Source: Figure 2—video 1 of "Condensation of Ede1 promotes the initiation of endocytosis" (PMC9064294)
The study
The authors work on Ede1, an early-arriving endocytic protein of budding yeast (Saccharomyces cerevisiae). In cells that make too much Ede1, the protein gathers in large bright assemblies, much bigger and brighter than normal endocytic sites. The authors use live fluorescence imaging to examine the physical properties of these assemblies.

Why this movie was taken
It is a photobleaching experiment in which a laser bleaches only part of an assembly. The cells overexpress Ede1 tagged with EGFP; grey level shows EGFP-Ede1 fluorescence, the only signal. There are four panels, not individually labelled, apparently four separate examples, each a close-up about 1.5 µm wide, so single pixels are visible. The clock runs from −1 s to 10 s; bleaching is presumably at time 0. The frame interval is not stated (roughly 0.1 s judging from the frame count). The bleach spot was probably about 0.5 µm across. Scale bar 1 µm.

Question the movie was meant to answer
After part of an assembly is bleached, how does the fluorescence in the bleached and unbleached parts change over time, if at all?

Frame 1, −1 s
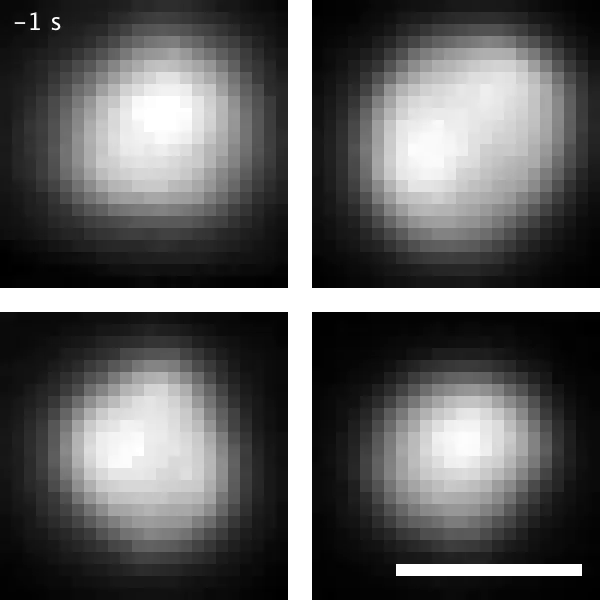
Ede1, the yeast relative of Eps15, normally helps start clathrin-mediated endocytosis. It arrives early at the plasma membrane and, through its EH domains, central low-complexity and coiled-coil regions and ubiquitin-binding C-terminus, brings together adaptors and other copies of itself. Normal sites are small, diffraction-limited patches that Ede1 leaves before the vesicle is pulled inward. Here overexpression supplies more Ede1 than those sites use, and the excess EGFP-Ede1 collects into large assemblies, probably held together by many weak contacts.

Before bleaching, each of the four assemblies is intact and dense with Ede1, forming a single rounded or slightly elongated body roughly 0.7–1.1 µm across, well above the blur of the microscope. Ede1 signal is uneven within them: one elongated assembly has a brighter end, and the others have an off-centre peak. This may reflect thickness, or more than one body lying close together, as much as true differences in concentration.

Rounded shape alone cannot tell a liquid from a solid. Bleaching one part marks the Ede1 there as dark. If molecules mix internally, the dark part should brighten while the unbleached part dims; if they are locked in place, the boundary should persist. Refilling from the cytosol would brighten the dark part without matching loss next door.

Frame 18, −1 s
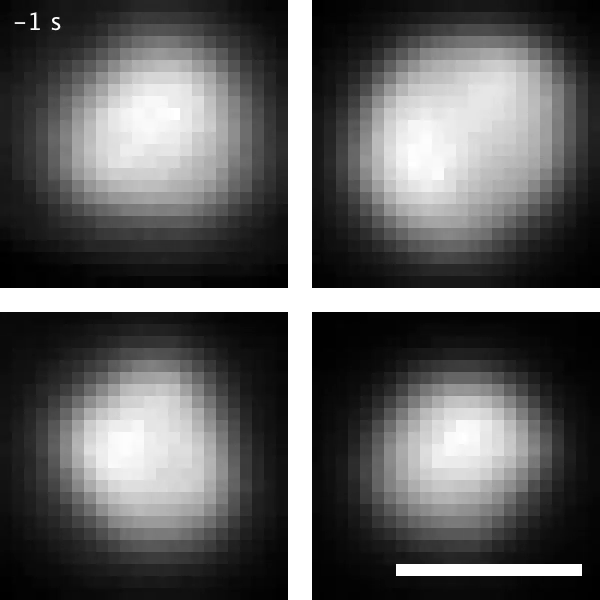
The four Ede1 assemblies are holding steady. Over this pre-bleach stretch, probably a second or so, none visibly splits, fuses, changes outline or drifts appreciably, and none dims obviously under the imaging light. The elongated assembly keeps its brighter end and the others keep their off-centre peaks. The pixel-to-pixel shimmer at those peaks, most noticeable in one of the larger assemblies, comes and goes between frames and is no more than noise or slight jitter.

The lasting unevenness suggests a stable feature, such as a thicker region or two adjoining bodies, rather than a passing fluctuation. It does not show that Ede1 is immobile. With every copy fluorescent, molecules could be swapping places rapidly, or exchanging with the cytosol in balance, without altering the overall pattern. This quiet baseline means that a sustained redistribution after bleaching could not easily be put down to ongoing movement or reshaping of the assemblies.

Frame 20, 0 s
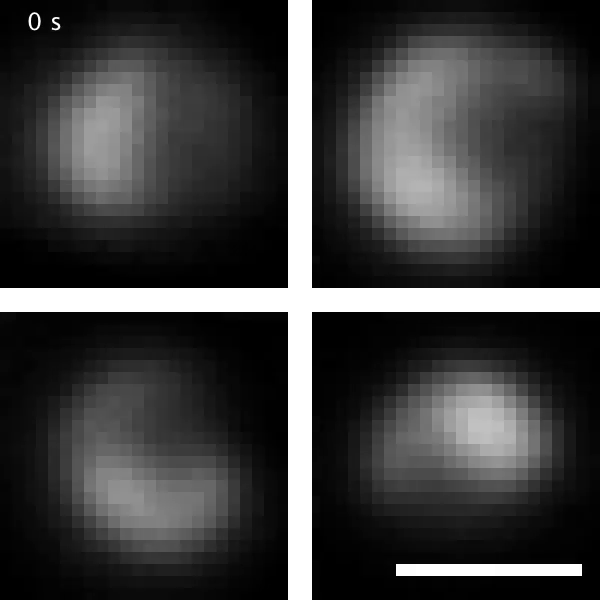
The laser has just turned part of the Ede1 in each assembly dark, so every body now holds bleached and fluorescent molecules side by side. The protein itself is presumably still there: GFP has lost its fluorescence, and faint residual signal still traces much of each original outline, with no sign of collapse or splitting. One side is strongly dimmed in all four, to about a third of its former signal or less, leaving a bright cap or crescent or, in the largest assembly, a C-shaped remainder around the bleached zone.

The spared side has lost signal too, though less than its peak suggests. The brightest surviving spot keeps roughly three-quarters to four-fifths of what that same spot had before; in the two left-hand bodies the original peak lay inside the bleached zone and is simply gone. Spill from the bleaching beam and loss of blurred light from the bleached neighbour could explain the milder loss, but so could Ede1 mixing during the pulse. The graded border fits any of these. The steep contrast shows that mixing is not complete on the timescale of bleaching and capture, but one post-bleach moment cannot separate slow mixing from none.

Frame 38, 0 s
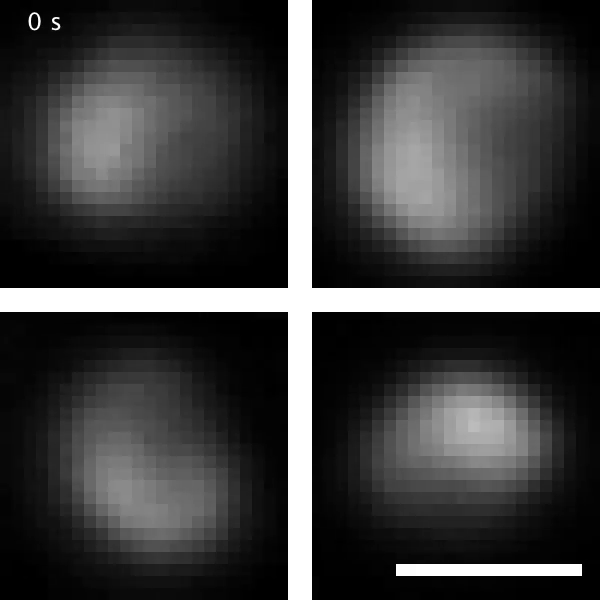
Ede1 is mixing inside the assemblies. In all four, the bleached side brightens while the bright side dims, each outline staying nearly the same, all before the clock leaves 0 s. The change is gradual: the border softens first, the hollow of the C in the largest assembly fills from its flanks, and the far bleached edge lags. That gradient is what diffusion from the unbleached neighbour predicts, with bleached copies presumably moving the other way.

Cytosolic supply or GFP recovering from a dark state could brighten the bleached side but would not dim the other. Imaging bleach would dim without refilling, and rotation would carry the bright cap around intact; here contrast falls. These may still contribute a little.

So Ede1 is not locked in place, settling the earlier doubt between slow mixing and none. Its contacts probably break and re-form quickly, though crowding should make it far slower than free cytosolic protein. Mixing remains incomplete, so an immobile fraction is not excluded.

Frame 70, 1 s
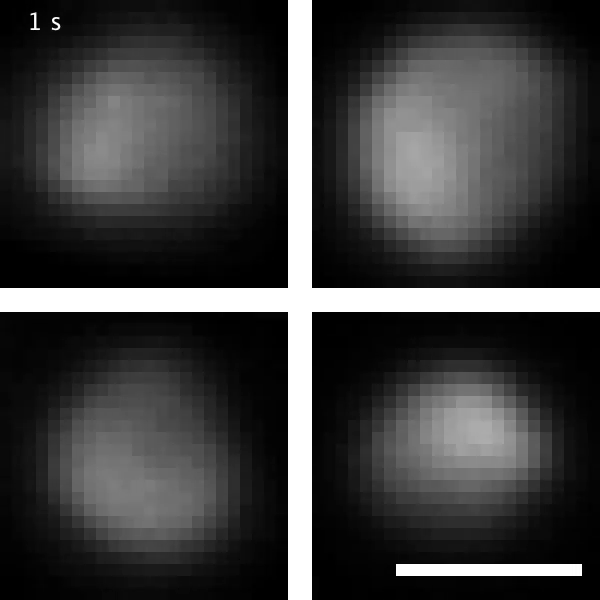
Ede1 keeps mixing, and the imbalance left by the laser is shrinking in all four assemblies at much the same pace. Each has lost roughly 40–50% of its imposed contrast: the bleached sides brighten, the bright sides fade. None is even yet. In the two on the left, the bright cap has spread inward but still sits on the spared side; the largest has a shallower hollow with a bright flank, and the lower-right one keeps a distinct peak while its bleached flank brightens modestly. Outlines barely change, so molecules are moving within bodies that hold their shape.

The pace is slower than the clock's whole seconds suggest, because nearly two seconds' worth of evenly spaced images carry the label 0 s; about 2.5 s have passed since bleaching. Losing about half the contrast in that time across a body just under a micrometre wide suggests diffusion of order 0.01 µm²/s, a rough guess that ignores blur and bleach shape. Cytosolic Ede1, itself slowed by oligomerization, was measured at 0.59 µm²/s [PMC4299599], so crowding and repeated binding probably hold it back tens of times. A remaining peak need not mean immobile Ede1, because these bodies were uneven before bleaching; full mixing should restore that pattern, dimmer, rather than uniformity.

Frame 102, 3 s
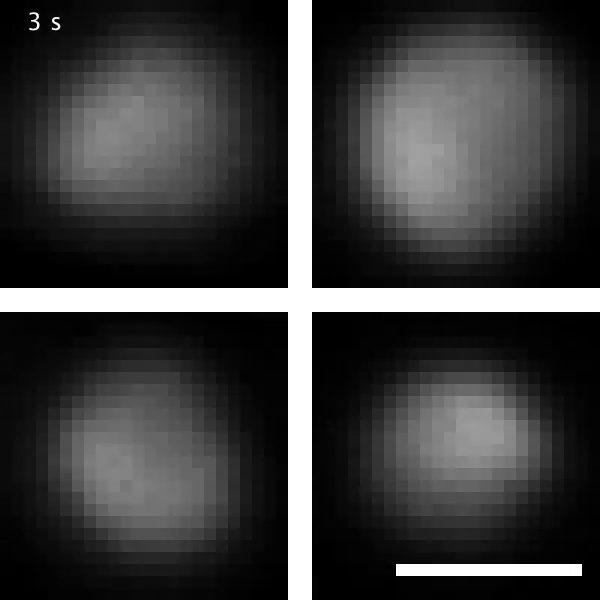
Ede1 is still mixing within the assemblies, with the net flow easing gradually as the difference between the two sides shrinks. Around half the imposed contrast was still present at 1 s; now a little under half remains in the two left-hand bodies and somewhat less in the two on the right. In the largest, the once-hollow side has filled to a mid-grey while the bright flank fades. In the upper-left example, the peak has moved inward from the unbleached edge to form a broad central ridge. The lower-right one keeps an off-centre peak, dimmer, with its bleached flank brighter.

In the lower-left assembly the brightest zone is moving off the unbleached edge and back toward where its peak lay before bleaching; a slight local brightening within it is no more than flicker. Diffusion explains that shift well: as bleached and fluorescent copies become evenly mixed, brightness should again follow how much Ede1 each region holds.

Outlines hold, so the bodies stay cohesive while Ede1 moves through them. The remaining peaks could be unfinished mixing, original unevenness or a slow fraction.

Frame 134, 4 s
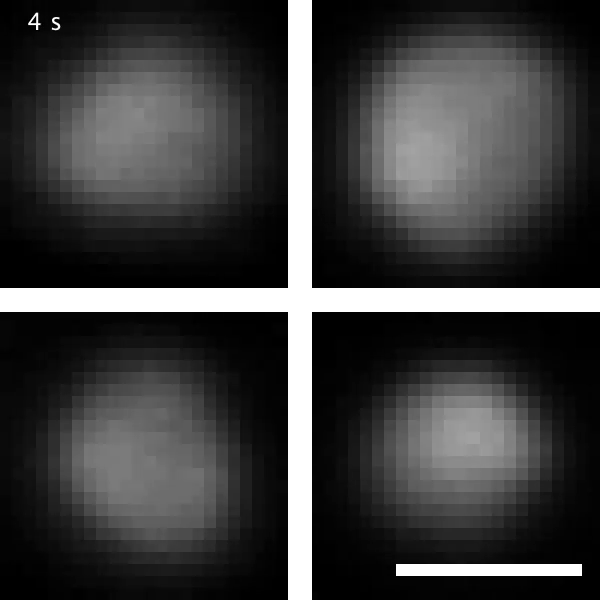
Ede1 is still redistributing in all four assemblies, though more slowly in the upper-left one. In the lower-left body the once-bleached side gains and the crescent fades into a broad plateau whose brightest part is returning toward its pre-bleach place. The largest assembly's hollow side keeps filling, and the lower-right body's bleached flank brightens while its peak edges back toward the centre. In the upper-left body the ridge spreads across the middle with little further change in contrast.

Roughly a quarter of the imposed contrast remains in the two right-hand bodies, and a third or more in the two on the left. Losing contrast smoothly over several seconds, rather than in a quick step, fits exchange by diffusion through a dense medium. Slow net change does not mean slow molecules: as the gradient runs down, Ede1 can keep swapping places with less and less effect on the picture. The largest body's bright flank lies where its bright end was before bleaching, so part of it is probably original unevenness, such as a thicker region or a joint between two bodies. All four outlines hold.

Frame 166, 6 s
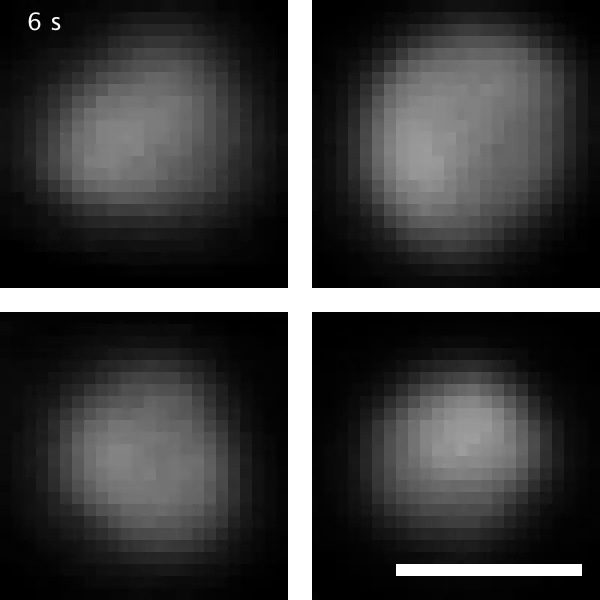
The four assemblies now part ways. In the two on the right Ede1 goes on evening out: the largest body's once-bleached side brightens while its flank fades, and the lower-right body's peak settles back near where it lay before bleaching. So at least part of those bright zones was unfinished mixing rather than permanently trapped protein. In the two on the left the contrast has levelled off, with only flicker along their broad plateaus and roughly a third of the imposed imbalance still showing. A slow Ede1 fraction could hold it there, but so could a shift of the body by a few tens of nanometres relative to its pre-bleach position.

Total brightness has changed little since the bleach. The two left-hand bodies have regained about 5% of their pre-bleach signal and the largest about 2%, while the lower-right one has gained none. Most of the refilling was therefore fluorescent Ede1 being shared within each body. The small gain could be supply from the cytosol, from parts of the body above or below focus, or GFP leaving a dark state; slight imaging bleach could hide more. Exchange across the surface may be slower than movement inside, or the cytosolic pool may be small. The outlines hold, so the bodies stay cohesive despite mobile contents.

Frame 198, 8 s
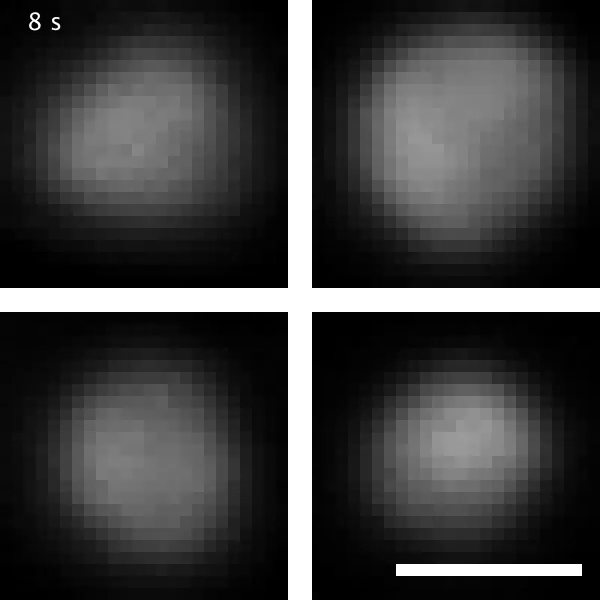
Ede1 continues to even out slowly in the two right-hand assemblies, while the two on the left hold the broad plateaus they had already reached. In the largest, the once-bleached side gains a little more, and the bright end with its fainter extension again resembles the pre-bleach pattern. In the lower-right body the spared side fades a little and the peak now sits where it sat before bleaching, at lower brightness. That peak is therefore mostly the body's own profile: a compact, rounded body looks brightest where it is thickest, especially after optical blur.

The lower-right body is the smallest, yet it has not evened out sooner than the largest. If only size mattered it should have, so its Ede1 may move more slowly, the bleach geometry may differ, or focus and imaging bleach may add to the fading of its bright side.

No assembly comes near its pre-bleach brightness, so net supply from the cytosol still appears small. A plateau means balanced exchange, not arrest: bleached and fluorescent copies are probably still trading places unseen.

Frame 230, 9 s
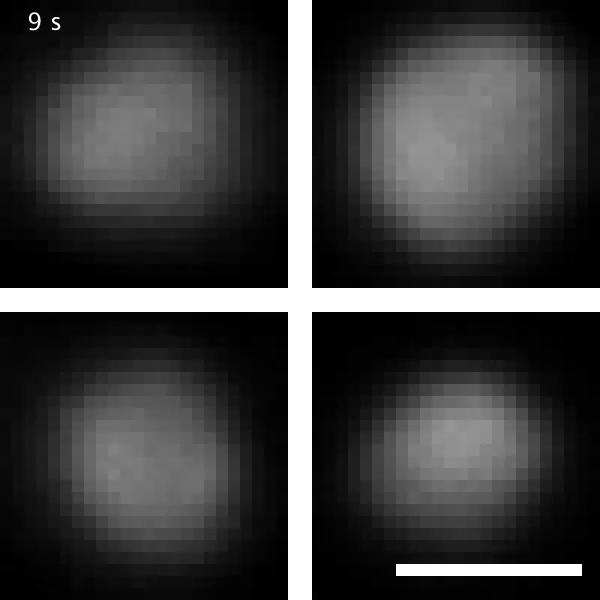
Ede1 in the two right-hand assemblies is now almost evenly mixed: the last trace of the laser's imbalance is fading there, and each body shows close to its pre-bleach pattern at lower brightness. The largest keeps its brighter flank and the lower-right one its peak, but both features were present before bleaching, so a thicker region or adjoining bodies accounts for them better than trapped Ede1. In the lower-right body the spared side dims with hardly any gain on the other, so slow imaging bleach or a small focus change probably contributes as well as mixing.

The two on the left remain broad and nearly flat, with no further evening-out above flicker. The upper-left body is slightly dimmer overall, again without a matching gain inside it, which fits imaging bleach or focus and gives no sign of strong resupply from the cytosol. Their leftover imbalance is where a slowly exchanging Ede1 fraction remains possible.

The bodies keep their outlines, so whatever contacts hold Ede1 together probably turn over without the assembly coming apart.

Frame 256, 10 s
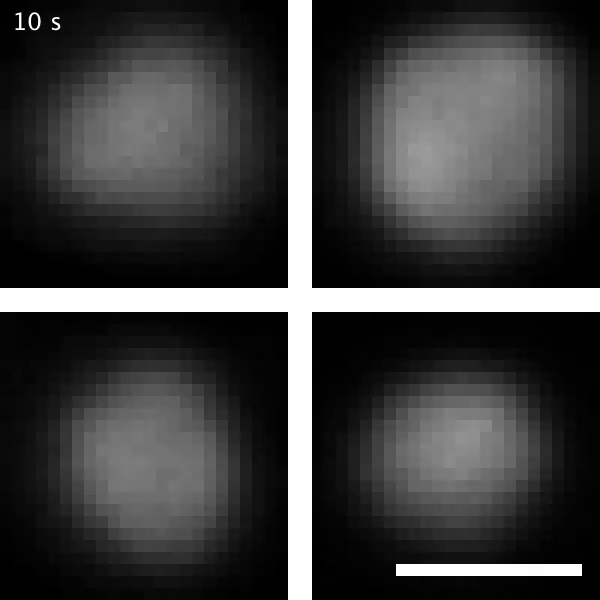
Ede1 in the two right-hand assemblies ends essentially evenly mixed: bleached and spared sides now hold the same fraction, a little over half, of their pre-bleach signal. The largest keeps the brighter flank and the lower-right one the peak that each had at the start. The two left-hand bodies stay broad and nearly flat. In the upper-left one the signal shifts slightly toward the once-bleached side in the last second or so; after several level seconds, slight sideways movement of the body is a likelier cause than a burst of mixing. About a quarter of the imposed imbalance remains in both.

Taken together, the bleached parts filled while the unbleached parts dimmed, half of the contrast going in about 3 s and the rest more slowly, inside outlines that held. Ede1 is therefore mobile within a cohesive body, as expected if many weak contacts keep breaking and re-forming while the protein remains concentrated. A rigid aggregate, with most copies locked in place, would have kept its bleached boundary. Little net brightness returned, so resupply from the cytosol looks small.

This fits a liquid-like condensate, but mixing alone does not prove one: fusion and rounding-up, or reversible dissolution, would be independent tests. The leftover imbalance in the two left-hand bodies still leaves room for a slow fraction.

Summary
Ede1 normally helps start endocytosis at small membrane patches. Overproduced, it gathers into assemblies, probably through many weak, reversible contacts. Before bleaching the four bodies are steady and uneven in brightness. At 0 s the laser darkens part of each, and the spared part is dimmer too, perhaps through beam spill, blur or mixing during the pulse. Bleached and fluorescent Ede1 then trade places: the dark side fills while the bright side fades, steadily rather than in a burst. About a quarter of the contrast goes in the first second and half in about 3 s, counting evenly spaced images from the bleach. The two left-hand bodies level off by about 4–5 s on the clock with some imbalance left; the two on the right keep evening out until 9–10 s and regain their pre-bleach patterns at a little over half the brightness. Outlines hold. Total signal rises by about 4–5% of its pre-bleach level in the left-hand pair and in the largest body, and not at all in the lower-right one. Ede1 therefore moves within cohesive bodies, with little net cytosolic supply over these seconds.

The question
The bleached part brightens and the unbleached part dims until the imposed contrast disappears in two bodies and falls to roughly a quarter in the other two. The 0 s frame shows the contrast, 3 s the partial evening-out, and 8–10 s the near-plateau. Coupled gain and loss indicate internal mixing, rather than cytosolic refilling or imaging bleach alone. In other condensates this half-bleach signature separates phase-separated bodies from molecules binding to clustered fixed sites [PMC9758202]. The movie answers the question clearly in direction, and fairly well in pace: diffusion of order 0.01 µm²/s, against 0.59 µm²/s for cytosolic Ede1 [PMC4299599]. Any immobile fraction needs curves corrected for imaging bleach and drift. Comparison with the −1 s frame leaves little need for one in the right-hand bodies, whose final patterns match their original ones. Mobility fits a liquid-like condensate but does not prove one.

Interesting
1. The largest body regains its bright end and fainter extension after mixing. This could be a thicker region or two bodies that share Ede1 without rounding into one. I am fairly sure of the pattern, less of its cause. Three-dimensional super-resolution or correlative electron microscopy could test it.

2. The two left-hand bodies, whose original peaks were bleached, stop evening out with a quarter to a third of the contrast left. Some Ede1 may exchange slowly, but a sideways shift of about 65 nm since the bleach would look much the same. I am unsure. Longer recordings aligned to a second, unbleached marker, or single-molecule tracking, could separate these.

3. Ede1 mixes inside within seconds while total brightness recovers little. The surface may limit exchange, or the cytosolic pool may be small. In another study, bleached Ede1 foci recovered with a half-time of about 4.5 s [PMC10792233], so exchange may depend on focus size or Ede1 level. I am moderately sure of the contrast, less of its reason. Bleaching whole assemblies, measuring cytosolic Ede1 and varying its expression would distinguish them.

4. The smallest body, at lower right, evens out no faster than the largest, although diffusion across a shorter path should finish sooner. Its Ede1 may be more tightly held, or fading from imaging or focus may stretch its curve. I am unsure. Measuring mixing time against diameter in many assemblies would show whether mobility varies between them.

